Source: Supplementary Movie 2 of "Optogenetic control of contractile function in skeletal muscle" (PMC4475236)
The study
The authors use transgenic mice that express the light-gated cation channel Channelrhodopsin-2 (ChR2 H134R fused to EYFP, CAG promoter) and test what light applied directly to skeletal muscle does, in single fibres, whole soleus muscles and explanted larynges.

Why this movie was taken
It belongs to the larynx experiments. A larynx from a ChR2 mouse is removed, so it is denervated, and kept in gassed Tyrode solution. A 400-µm light guide coupled to a 470-nm LED is placed in front of one intralaryngeal muscle, the posterior cricoarytenoid, to give pulsed blue light. The view is a single greyscale panel through a macroscope under white light; a 542 ± 27-nm filter blocks the stimulation light, so the pulses need not be visible. No fluorescence is shown. The area between the vocal cords appears darker than the surrounding tissue. Stimulations in this series lasted 4 s, and videos were recorded at 15 or 30 frames per second; the exact rate, pulse pattern and light timing of this file are not stated. No clock or scale bar.

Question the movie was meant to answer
Does the area between the vocal cords change when this muscle is illuminated, and if so, how and for how long?

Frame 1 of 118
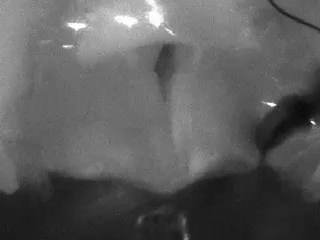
This is an explanted mouse larynx, in which the paired vocal cords border the glottis, the airway opening seen here as a dark, narrow wedge. Each cord is anchored at one end to the thyroid cartilage and at the other to an arytenoid cartilage that pivots on the cricoid. The posterior cricoarytenoid is the main glottis opener: it pulls on the arytenoid's muscular process and swings the cord outward, while other intralaryngeal muscles close the gap. In life, the recurrent laryngeal nerve commands these muscles, and its loss can leave the airway dangerously narrow.

Removal has cut off that central drive. The experiment asks whether ChR2 in the muscle membrane can substitute for it: blue light should open the channel and depolarize the fibres, triggering action potentials, calcium release from the sarcoplasmic reticulum and shortening. Because ChR2 expression is widespread, selectivity depends on where the light lands, and surviving nerve terminals could also respond.

The glottis is now only partly open, wider at one end and tapering almost to closure at the other. This probably reflects the passive balance of cartilage, ligament and resting muscle before stimulation, but one frame cannot establish whether the light is off or the muscle relaxed.

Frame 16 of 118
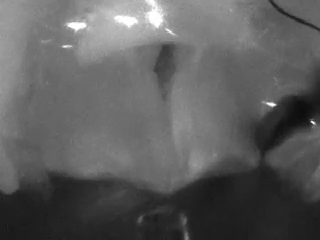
The larynx is holding still: the glottis keeps the same partly open wedge, and neither vocal cord nor the tissue around the arytenoids shifts beyond frame-to-frame noise. At 15 or 30 frames per second, this covers about half a second to one second, long enough for a skeletal muscle twitch to come and go, so the posterior cricoarytenoid shows no sign of starting to contract or relax.

The steadiness supports the earlier reading that this is the passive resting aperture, probably set by elastic ligaments, cartilage joints and resting muscle with the brainstem's respiratory drive cut off. It also gives a stable baseline, with no visible spontaneous twitching or drift, against which a later light response can be judged. A steady, fused contraction could also look motionless, so only a later change in the gap can confirm that the muscle is at rest now.

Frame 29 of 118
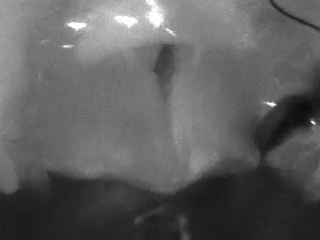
The larynx still shows no abduction: the glottis keeps its narrow wedge, and the medial edges of both vocal cords stay in place. If the posterior cricoarytenoid were shortening effectively, the arytenoid should swing and carry the cord outward, widening the gap. Its absence suggests the muscle is not yet developing enough force to overcome the passive stiffness of the ligaments, joints and opposing muscles, most likely because stimulation has not begun.

The aperture varies by only about 1 to 2% over the whole interval, and the free tissue margins keep their positions too. A brief overall brightening of about 4% around frames 25 to 27 comes without any edge moving, so it says nothing about muscle force. A weak contraction too small to turn the arytenoid cannot be excluded without the light timing. The resting baseline therefore now extends through roughly the first one to two seconds, with an aperture stable enough for later opening to stand out.

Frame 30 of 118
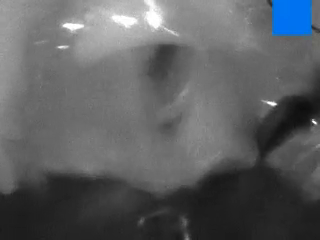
The posterior cricoarytenoid has apparently begun to contract and abduct the cords. As the on-screen stimulus marker appears, the medial cord margins separate within one frame (about 33 to 67 ms at the stated rates), and the dark gap roughly doubles in area. It broadens to both sides, and a second dark pocket opens where the wedge had tapered almost shut. The pale oblique band between them may be deeper tissue or a cord margin caught moving, since the edges are blurred, so this size is only approximate.

This speed fits known excitation-contraction coupling: ChR2 current, action potential, calcium release and cross-bridge force take only milliseconds in fast fibres, and the mouse posterior cricoarytenoid is mainly fast-twitch (PMC3909200). The outer tissue margins stay where they were, and only the flap over the wide end of the glottis is nudged sideways, so this is movement of the cords rather than a tug on the whole larynx. The timing confirms the earlier frames as an unstimulated baseline. Opening argues against dominant recruitment of the adductors, though it cannot separate direct fibre excitation from surviving nerve terminals.

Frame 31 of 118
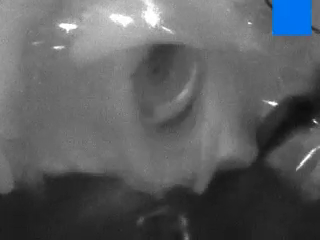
The posterior cricoarytenoid's contraction has now opened the glottis wide. In one more frame the cords have swung further apart, turning the blurred slit into a rounded oval, including the end that was almost closed at rest. Opening there fits arytenoid rotation, since the arytenoids carry the mobile ends of the cords, though the cartilages themselves are not resolved.

The pale band keeps its place inside the aperture as a smooth curve behind the cord edges, so it is probably the deeper airway wall, perhaps cricoid or tracheal, rather than a moving cord margin. Both cords move although one muscle was targeted, so light may have reached its partner on the other side, or the joints and ligaments may share the pull. New ridges and an indented free margin beyond the tapered end suggest tissue buckling under load.

Most of the opening has taken about two frames, as expected for fast fibres, but whether this is a first twitch or the start of a fused contraction remains open.

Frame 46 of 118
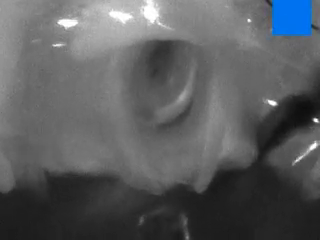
The posterior cricoarytenoid is now holding the airway open, which answers the twitch question: this is a sustained contraction. The cords complete the last fifth or so of their opening by about frames 33 to 34, and the glottis stays at its widest until about frame 44. The stimulus marker has now been on for roughly 0.5 to 1 s, whereas a single twitch of a fast laryngeal muscle would be expected to relax within about a tenth of a second.

Probably each light pulse triggers another calcium release before the sarcoplasmic reticulum has cleared the last, so the twitches fuse into a tetanus. The late gain fits force summation and stretching of ligaments and joints until they balance the muscle's pull. The folds running from the cords toward the free margin stand out, consistent with tissue under steady load. The flap over the glottis is drawn sideways, while the outer margins hardly move, so the load is mostly local.

In the last few frames both cord edges begin to ease inward by only 1 to 2% of the gap, too little to tell early loss of force from tissue settling. There is no rapid ChR2 desensitization or depolarization block strong enough to let the cords fall back.

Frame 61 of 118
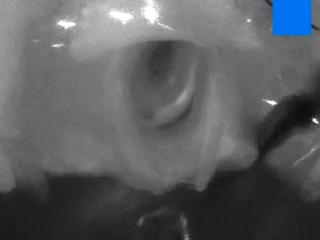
The posterior cricoarytenoid is still holding the glottis open, but its hold is starting to ease: both cords creep inward through this interval, and by frame 61 the gap at mid-length is about 4 to 5% narrower than at its widest. The deep airway wall seen through the opening moves far less, so the drift belongs to the cords and not to the whole preparation. There is no rhythmic flutter. The marked stimulus has now lasted about 32 frames, roughly 1 to 2 s.

The nearly complete hold supports a fused tetanus, probably with enough ChR2 current after each pulse to keep the fibres excited, and with calcium and ATP supply keeping cross-bridges cycling. The slow easing could mean slightly falling force, for example from ChR2 desensitization, failing excitation in some fibres or early fatigue. Creep in the joints and mucosa under load is an alternative, though creep under an unchanged outward pull should let the cords yield outward rather than inward. Sustained opening matters because an airway needs to stay open through a whole inspiration, and a brief twitch would not achieve that. Reversibility remains untested until the light goes off.

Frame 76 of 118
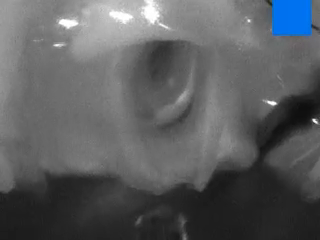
The posterior cricoarytenoid keeps the airway open with a slightly weaker hold. The gap at mid-length is now about 6% narrower than at its widest. Most of the further loss is on one side, where the cord and the fold beyond it keep drifting inward while the opposite cord has settled, and the change is slower than in the interval before. There is no clear pulsing while the stimulus marker stays on. The hold now spans 46 frames, about 1.5 s at 30 frames per second or 3 s at 15.

So small and slowing a loss argues against rapid fatigue or a broad failure of excitation. ChR2(H134R) photocurrent is known to fall from an early peak to a steady level that lasts as long as the light (PMC8039938). The remaining current is therefore probably enough to keep most fibres active, directly or through nerve terminals, while a few drop out or weaken. The one-sided part suggests the two sides do not carry equal force, perhaps because they receive unequal light. If this is a 4 s stimulus, it should end within this movie only at the slower frame rate, around frame 90, when relaxation can be tested.

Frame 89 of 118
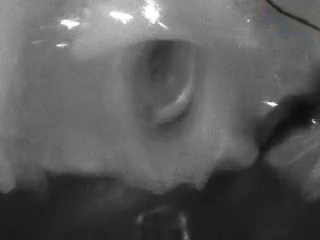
The posterior cricoarytenoid has just lost its light drive and is starting to relax. The marker stays on through frame 88, with the gap only about 6% narrower than at its widest. At frame 89, the first without the marker, both cords ease toward the airway by about as much again as they had drifted during the whole hold, and the tense folds between the glottis and the free margin soften and flatten. The glottis is still mostly open, so the muscle has begun unloading the tissue before the main closure.

If the marker tracks the stimulus, its 59 frames match the 4 s protocol at 15 frames per second (3.9 s), so opening was held for nearly 4 s with only a small, gradual loss.

ChR2 is known to close within tens of milliseconds in darkness. Action potentials should then stop, while calcium reuptake by the sarcoplasmic reticulum and cross-bridge detachment take longer, probably explaining the lingering aperture. The exact lag is uncertain, because the light may end anywhere within a frame. Elastic ligaments and joints should supply the return force, but full reversal is not yet shown.

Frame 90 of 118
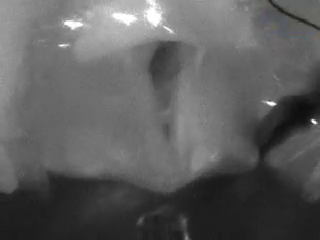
The posterior cricoarytenoid has let go, and the glottis has recoiled most of the way in a single frame, about 67 ms if the movie runs at 15 frames per second. Only about a fifth of the light-evoked increase in aperture remains. Both cords swing toward the midline, turning the wide oval into a narrow wedge with a small separate pocket at its tapered end. The indented free margin smooths out as its load disappears.

This abrupt fall, after the slight easing one frame earlier, fits fast fibres: calcium is probably pumped back into the sarcoplasmic reticulum, cross-bridges detach, and stretched ligaments and joints return the arytenoids. The small first step and large second one may mean that force must drop well below its plateau before the elastic tissues win, but at this frame rate the force curve itself cannot be read. Active adductor pull is not excluded, but passive recoil suffices.

The two-pocket shape resembles the first opening frame, and the cords now cover most of the pale band, supporting its reading as deeper airway wall. The remaining pocket shows that closure to the resting aperture is not yet complete.

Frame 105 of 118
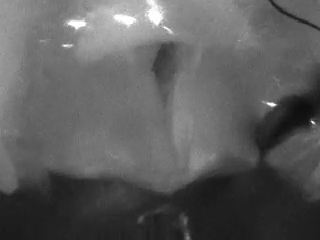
The larynx is returning toward rest in a slower tail. After the abrupt recoil, the cords meet again at the tapered end, the small second pocket shrinks and is lost by about frame 95, and the main wedge narrows quickly until about frame 97. It then goes on narrowing more slowly through frame 105, when the gap is still about 15% wider at its broad end than before stimulation. At 15 frames per second, this interval lasts about 1 s, much longer than the main fall.

The fast phase probably reflects the posterior cricoarytenoid losing force. The tail may be viscoelastic creep of ligaments, joint capsules and mucosa, although a few slower-relaxing fibres could contribute.

More than 90% of the light-evoked opening has reversed, with no large contracture or obviously displaced arytenoid, but recovery is not yet complete. The cords settle without overshooting into full closure, which favours elastic return over a strong adductor contraction. With no rebound or spontaneous twitch visible, sustained opening appears to require continued light drive.

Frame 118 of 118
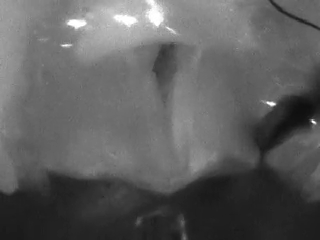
The larynx is now close to rest: the glottis keeps its narrow wedge, and neither cord moves beyond frame-to-frame variation. The broad end stays about 15% wider than before stimulation, which is less than 5% of the light-evoked opening. This small remainder could be slow tissue creep or a trace of lingering tone, and the movie ends too soon to tell. The posterior cricoarytenoid shows no delayed contraction, which argues against after-firing strong enough to move the arytenoids.

The movie therefore answers its question for one cycle: the glottis opens mostly within two frames, stays open for the whole marked stimulus with a gradual loss of about 6% of its width, and closes most of the way within two frames of the marker going off, with a slower tail after that. An airway cut off from the brainstem can thus still be opened through its own muscle. Light-evoked contraction of ChR2-expressing mouse limb muscle survives block of the neuromuscular junction (PMC4633712), so direct fibre excitation is the likely route here, but ChR2 in nerve terminals is not excluded. This single trial has no non-ChR2 control, and repeatability and long-term fatigue are untested.

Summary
The glottis is the airway gap between two vocal cords, each carried by an arytenoid cartilage that the posterior cricoarytenoid swings outward. In this explanted, denervated larynx, blue light on that muscle should open ChR2, depolarize the fibres and trigger calcium release and shortening. Times assume 15 frames per second, the rate at which the 59 marked frames match the 4 s protocol.

For about 1.9 s (frames 1–29) the cords rest around a narrow wedge, probably set by passive tissue. When the stimulus marker appears (frame 30), the cords separate; by frame 31 about four fifths of the opening is done, and by frames 33–34 it is complete. The airway stays open for almost 4 s, as expected of fused contraction, but from about frame 45 both cords creep inward, narrowing the gap by about 6%. At frame 89 (about 5.9 s), the first without the marker, both cords ease and the tissue folds soften. Most closure follows at frame 90. A slower tail runs to about frame 105, and a wedge slightly wider than at rest persists to frame 118.

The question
Yes: the area between the cords enlarges about sixfold when the muscle is illuminated, stays enlarged for the whole marked stimulus, and loses most of that gain within two frames of its end. About 94% of the gain is gone within half a second or so, and more than 95% by the end of the movie. The movie answers this clearly for one cycle: frames 1–29 give the baseline, 30–34 the opening, 34–88 the hold, 89–105 the reversal and 106–118 the near-rest state. The seconds depend on the inferred frame rate and on the marker tracking the light. The mechanism is only partly answered, because direct fibre excitation is not separated from surviving nerve terminals, the illuminated muscle is not visible, and there is no control larynx or repeat trial here. In another larynx of the same study (Supplementary Movie 3), light on a different laryngeal muscle narrows the gap, so the direction of movement follows where the light lands.

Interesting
Both cords abduct to a similar extent although one muscle was targeted. In a virus-treated larynx of the same study (Supplementary Movie 4), the light guide sits at the midline and glows while the marker is on. A similar tip lies at the midline here, so light may well reach the muscles of both sides, though joints and tissues could also share the pull. Narrowing the beam or cutting one muscle, while tracking each cord, would test this.

Closing has three phases: a slight easing with softening folds, a fast fall, and a tail that leaves the gap slightly wide. Falling muscle force may precede viscoelastic settling. I am fairly confident of the sequence, less of its cause. Faster video with force recording, repeated with passive stretch and release of the arytenoid, would separate muscle from tissue.

The open hold does not flutter, but it sags slightly, more on one side late in the stimulus. The loss is small next to the virus-treated larynx, where the gap opens for about three frames and then falls back near rest while the guide stays lit. ChR2 desensitization, failing excitation or fatigue could each cause it, and aperture alone cannot choose between them. Measuring force, membrane potential and aperture together across light intensities, pulse rates and longer trains would show which fails first.

